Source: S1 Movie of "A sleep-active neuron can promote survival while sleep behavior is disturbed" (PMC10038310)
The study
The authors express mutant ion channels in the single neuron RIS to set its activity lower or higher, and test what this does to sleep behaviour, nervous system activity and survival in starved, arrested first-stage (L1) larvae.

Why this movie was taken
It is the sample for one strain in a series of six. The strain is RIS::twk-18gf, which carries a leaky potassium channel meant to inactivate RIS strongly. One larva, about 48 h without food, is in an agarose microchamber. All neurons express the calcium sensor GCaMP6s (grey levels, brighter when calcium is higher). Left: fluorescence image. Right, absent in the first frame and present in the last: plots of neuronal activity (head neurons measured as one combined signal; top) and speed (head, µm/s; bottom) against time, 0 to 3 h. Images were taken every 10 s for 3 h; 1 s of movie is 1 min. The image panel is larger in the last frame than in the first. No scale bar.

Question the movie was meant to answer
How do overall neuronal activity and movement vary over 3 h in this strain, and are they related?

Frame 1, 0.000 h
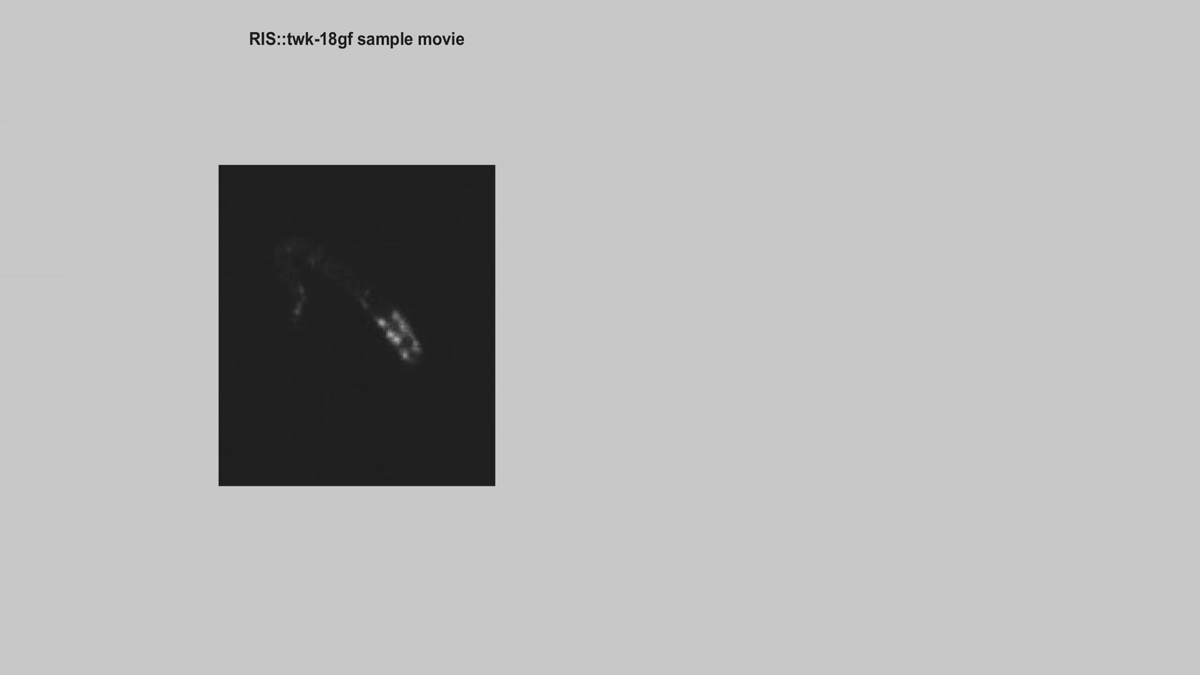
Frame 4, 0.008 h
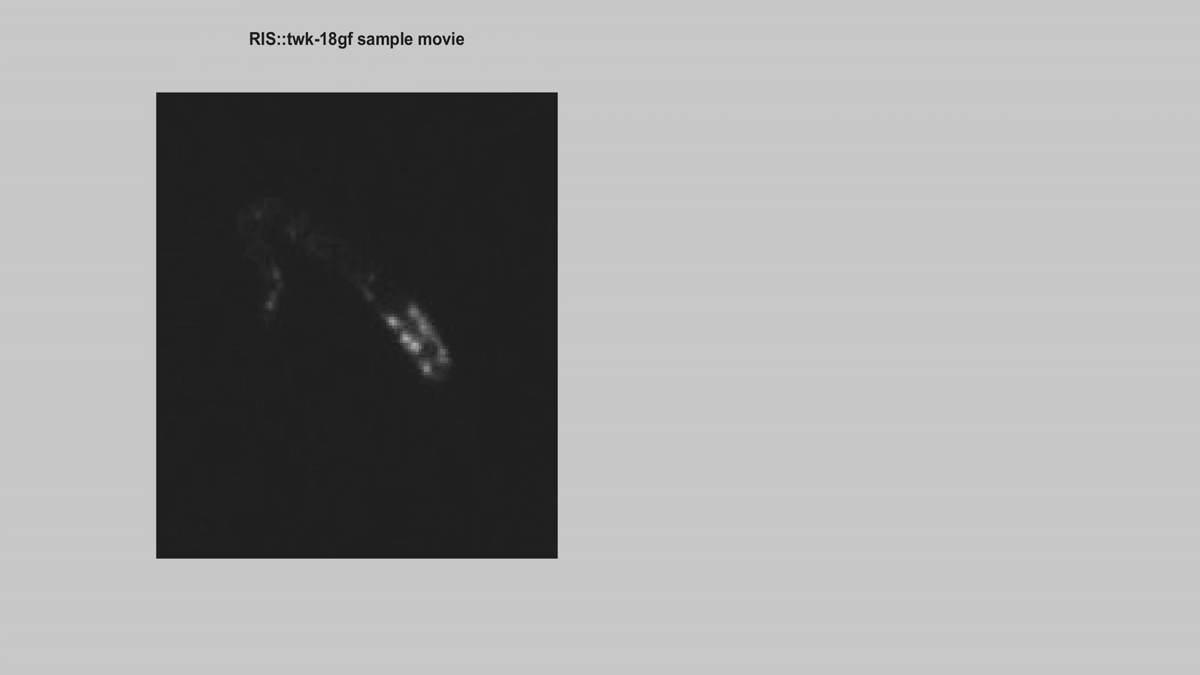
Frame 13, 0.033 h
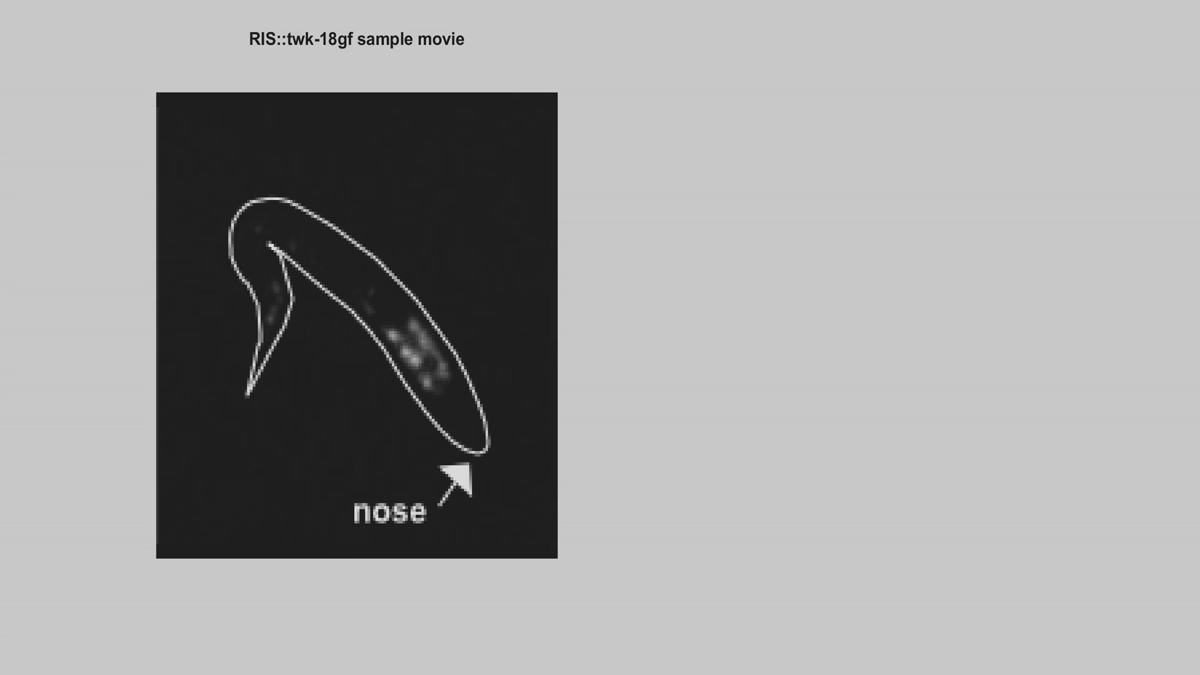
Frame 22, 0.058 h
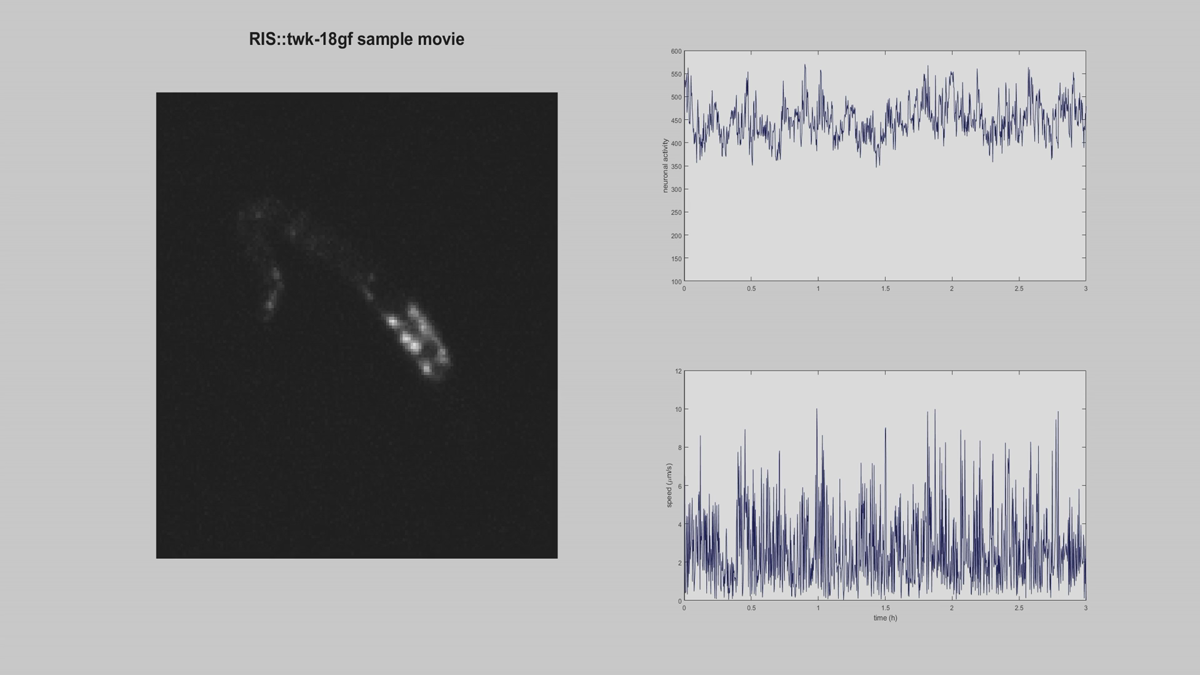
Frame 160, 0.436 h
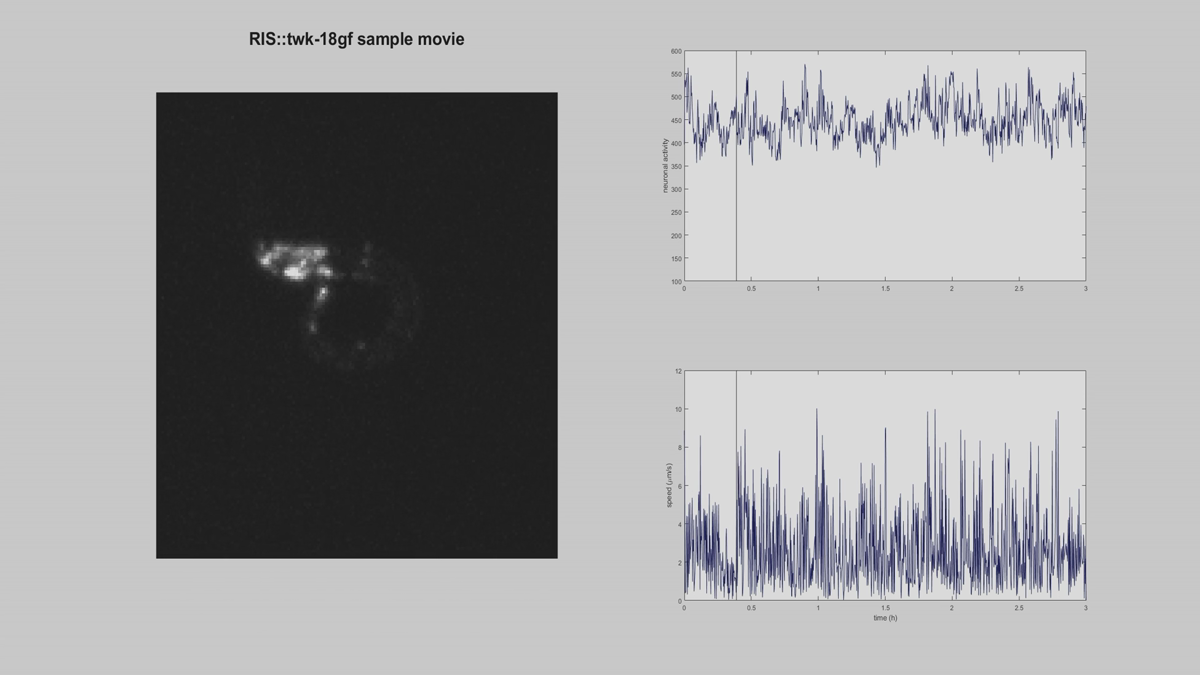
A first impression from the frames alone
The only long slow spell ends in a held coil while head calcium recovers, then stops abruptly. Seen: head speed stays mostly below 2 µm/s for about 7 minutes. Combined head calcium first sags to about 370, then climbs to about 450-475 during the stillest part, when the larva holds a tight coil. It then resumes its fastest sustained movement so far within about half a minute. Known: in starved L1 sleep, RIS activity goes with a joint fall in movement and head calcium. Inference: motor arrest and network silencing may be separable. This could be quiet wakefulness, or a RIS-independent sleep attempt that slows the body but cannot hold the network down. The early sag followed by recovery could be a failed shutdown. It is a single episode in one larva.

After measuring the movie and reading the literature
Sleepless worm slows down without quieting its brain
A starved worm larva whose main sleep neuron is blocked slowed down once in three hours, for about seven minutes, while its head neurons ended that spell about as active as usual; the paper's own averaged graph already shows slowing without clear quieting in this strain.

What cannot be decided comes first. There is one episode, in one larva, without an arousal test and without RIS calcium, so sleep and quiet wakefulness cannot be separated.

RIS is the neuron that normally stops a starved L1 larva and quiets its nervous system. In this strain a leaky potassium channel holds RIS down. The question is whether one slow spell at plot time 0.27-0.39 h shows stopping and silencing coming apart.

The slow spell is real. Plotted speed falls mostly below 2.5 µm/s, then jumps to 5-8 µm/s. It is the slowest stretch of the recording and lower than block-shuffled plotted speed allows (p<=0.006), although my coarser tracking supports this only weakly (p 0.03-0.33). It is not stillness: head displacement stays at half the median, against 2% in wild-type sleep. The 'held coil' is overstated. Head and tail shuttle past each other, and only about one minute is nearly static. Coiling alone does not explain the slowing, because compact postures elsewhere are not slow.

Head calcium runs from about 406 to 460, and the head brightens even without the nearby tail. But 460 is ordinary. Only 1 of the 6 slowest windows shows sag and recovery, and 3 of 3 other troughs occur at ordinary or higher speed. Speed and calcium are unrelated over 3 h (r=0.04), whereas 3 of 5 other strains' movies give 0.89-0.92. The sag is therefore weak evidence for a failed shutdown.

Slowing without clear silencing is already plotted. Fig 6B shows no significant calcium change at the onset of this strain's slow bouts while speed falls (p=0.263 and 0.007), and this recording is S5A. The text nevertheless calls the two readouts equivalent in all strains, from strain means. This one larva shows they need not coincide bout by bout; that is a caution, not a discovery. Some results go the other way: in this strain PLM and muscle calcium are lower in quiescent than in mobile bouts (Fig 7F, 8F), so partial dampening may persist.

Because the bout rule is scaled to each animal's own speed, slow wakefulness can score as quiescence; PMC6264389 raised the same worry. I favour low-mobility wakefulness (about 65%). A RIS-independent partial sleep state stays possible (about 18%), since RIS-defective larvae slow in lethargus (PMC7053779) and keep body quiescence with head movement (PMC7252393).

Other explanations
1) RIS-independent partial sleep or failed shutdown (about 18%). For: early sag with slowing; Fig 7F and 8F show partial dampening in this strain's slow bouts; aptf-1 larvae slow by 20% in lethargus (PMC7053779) and keep body quiescence with head and rocking movement (PMC7252393). Against: 3 of 3 other troughs lack slowing; 5 of the 6 slowest windows lack the sag and recovery; no arousal test.

2) Mechanical or geometric: coiling limits head displacement (about 7%). For: within the spell, compact frames are slower (median 18 versus 33 px per 20 s). Against: compact frames elsewhere are not slow (56 versus 50 px; n=98), and compactness does not predict displacement (rho 0.04; 5-min means r 0.23, in the predicted direction but weak). Slowing starts before the coil.

3) Imaging artefact as full cause of the calcium rise (about 5%; partial contribution likely). For: the bright tail lies beside the head; non-head light rises 26%. Against: the isolated head blob and its brightest 500 pixels also rise; compactness does not track plotted activity over the movie (rho -0.03).

Other or undecided: about 5%.

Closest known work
Nearest: PMC10038310 (source, opened): same strain and measurement; Fig 6B is the population form. Left as new: only one larva's sag and recovery, which 1 of 6 slow windows shows.
PMC6264389 (opened, passages): starved L1 sleep lowers head-neuron calcium; names falsely scored slow locomotion, non-sleep quiescence, or sleep not induced by RIS as causes of residual quiescence. Differs: no pan-neuronal imaging of that residual in the passages read.
PMC7252393 (opened): RIS-defective aptf-1 mutants keep body-bend quiescence with head movement and rocking; other stages, no calcium.
PMC7053779 (opened, passages): aptf-1 slows by 20% in lethargus almost without quiescence bouts; different stage.
PMC3699835 (not opened, search abstract only): quiet versus active wakefulness, L4 to adult.

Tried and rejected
First tracking run locked onto the grey panel border; discarded, redone with the dark panel detected. A check gave no output. Plot columns near 0.5 h held the cursor and were excluded in the later tests. Straight-line rocking of the head: first-component share 0.55, lowest 1% of windows, not supported. Tail overlap as the whole cause of the calcium rise: rejected. Coiling as the cause of slowing: compact frames elsewhere are not slow. Shuffle test at 20 s steps was weak (p 0.03-0.33); the digitised plot was stronger (p<=0.006); both reported. unc-58gf(weak) was unmeasured in the first version and is now measured.

